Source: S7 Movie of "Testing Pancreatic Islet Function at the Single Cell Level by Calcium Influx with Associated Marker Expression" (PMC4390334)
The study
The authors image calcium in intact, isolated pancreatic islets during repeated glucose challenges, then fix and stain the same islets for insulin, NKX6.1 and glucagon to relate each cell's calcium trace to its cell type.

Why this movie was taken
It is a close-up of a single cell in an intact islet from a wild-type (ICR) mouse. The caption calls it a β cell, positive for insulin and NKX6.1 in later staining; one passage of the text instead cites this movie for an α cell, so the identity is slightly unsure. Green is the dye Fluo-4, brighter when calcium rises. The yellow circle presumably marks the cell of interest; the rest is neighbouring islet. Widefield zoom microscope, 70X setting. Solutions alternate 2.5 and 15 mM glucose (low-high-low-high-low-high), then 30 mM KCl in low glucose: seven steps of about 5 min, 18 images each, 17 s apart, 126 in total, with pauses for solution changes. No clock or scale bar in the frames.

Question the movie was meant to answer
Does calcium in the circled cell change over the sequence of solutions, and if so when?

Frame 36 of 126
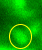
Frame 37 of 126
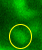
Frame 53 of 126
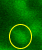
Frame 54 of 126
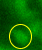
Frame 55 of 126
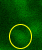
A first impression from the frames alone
One low-glucose block appears twice, and tissue outlines suggest the opening copy is the misplaced one. Seen: frames 37-54 repeat frames 1-18 in order, down to the grain. A living cell cannot reproduce its noise, so only one of these two low-glucose periods was recorded. The bent outline of the upper cells in frame 37 continues that in frame 36, and frame 54 runs into frame 55. Frame 18 does not match frames 19-22, where the upper tissue has a different outline. Inference: the block probably belongs at 37-54, which would mean the true starting baseline is missing and the first dip (18 to 19) compares images from different times. A real shift during the first exchange could also explain the mismatch. This affects any claim of baseline quiet or reproducible recovery.

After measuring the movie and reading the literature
The movie's first baseline reuses another step's images
The low-sugar periods before and after the first sugar challenge in this mouse islet movie are the same 18 camera images used twice, and the paper's human islet movie likewise shows one sugar response twice, while its diabetic mouse movie does not.

Raw files and timestamps were not available, so neither the cause nor the true position of the block can be proved.

The movie is meant to show a beta cell resting in low glucose, responding to high glucose and recovering. That needs two separate low-glucose recordings around the first challenge. There is one. In 18 of 18 frames, the camera noise of frames 1-18 matches frames 37-54 in order (mean r 0.57), while the other 20 step pairings stay within 0.021 of zero. An artificial half-pixel-shifted copy gives 0.69, and the db/db movie gives at most 0.012, so the test finds copies and does not invent them. The copies are not byte-identical; a steady sub-pixel shift suggests the copy preceded alignment. The published S2A and S2B plots show the same repeat by eye.

Of three independent islet recordings, two contain reuse. S6 shares the main movie's stack. In the human movie S9, the second high-glucose response repeats the first in 18 of 18 frames, and the opening baseline is made of the last ten frames of the third low-glucose step plus eight of them again. The db/db movie has none. Fig 5F agrees with S9, but Figs 5B, 5C and 1C do not look copied, so I do not extend this to the whole paper.

The first reader's placement at 37-54 is likely, about 70%. The 36/37 and 54/55 joins are good and 18/19 is poor, the block declines as after stimulation, and S9 offers a precedent. Against it, S6 is neutral, and frames 19-21 differ from the rest of their own step, so real movement at the first exchange could explain the mismatch.

Consequences: the three high-glucose responses and the KCl response in the wild-type movie are distinct images and stand. A measured starting baseline plus an independent recovery to the same level is not available; the return to 1.00 in S2B is built in. The dip at frame 19 may compare images from different times; the dips at 55 and 91 do not depend on this. The 'at least two' alpha-cell decreases share one low-glucose recording, and I could not reproduce that alpha trace from S6. In S9 only two of three responses are independent.

The paper plots but does not mention the repeat in passages read, and no correction surfaced. Image reuse is a known error, often honest (PMC4941872). Intent is untested.

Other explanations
1. Two real recordings that look alike: <0.1%. Real step pairs give r near 0 (20 of 20 in S7; 21 of 21 in S8), the copied pair 0.57.
2. Camera pattern or compression texture: <1%. It would raise all pairings and would not pick out frame order; no wrong pairing exceeds 0.067.
3. Movie-export fault only, analysis unaffected: about 5-10%. Against: S2A and S2B plots show the repeat, sub-pixel offset. For: plots compared by eye only; raw data unavailable.
4. Block belongs at 1-18 and the second low-glucose period is missing: about 30%. For: frames 19-21 differ from the rest of their step, so the poor 18/19 join may be real movement; S6 joins neutral. Against: S7 joins, decline, S9 precedent.

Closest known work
Nearest opened: PMC4941872 (Bik et al. 2016), one image presented as different conditions, 'most likely to result from honest errors' for simple duplications. Same kind; it differs in screening still figures. What is left as new is only this instance: reused time-lapse blocks in two of this paper's islet recordings.
PMC4390334 (source, opened): plots the repeated segments as separate steps without comment.
Not opened: PMC12505991 (automated still-image screening); PMC3471958 (independent mouse alpha-cell calcium).
No correction was returned by two searches; publisher notices and PubPeer could not be checked.

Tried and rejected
Byte-level identity of 1-18 and 37-54: rejected. S6 joins to settle placement: not decisive. S9 joins to settle which high-glucose copy is original: not decisive (18/19 0.874, 36/37 0.841, 54/55 0.854, 72/73 0.736). Recovering the published alpha trace from S6: failed; the ring average rises roughly 10% in the first high step instead of falling, and the best small region correlates only about 0.6-0.65 with eye-read values. The eye-read S2A correlation of 0.99 was read knowing the hypothesis and is not counted as independent evidence. S9 non-copied step pairs reach r = 0.072, from real motion or signal change rather than copying (inference).

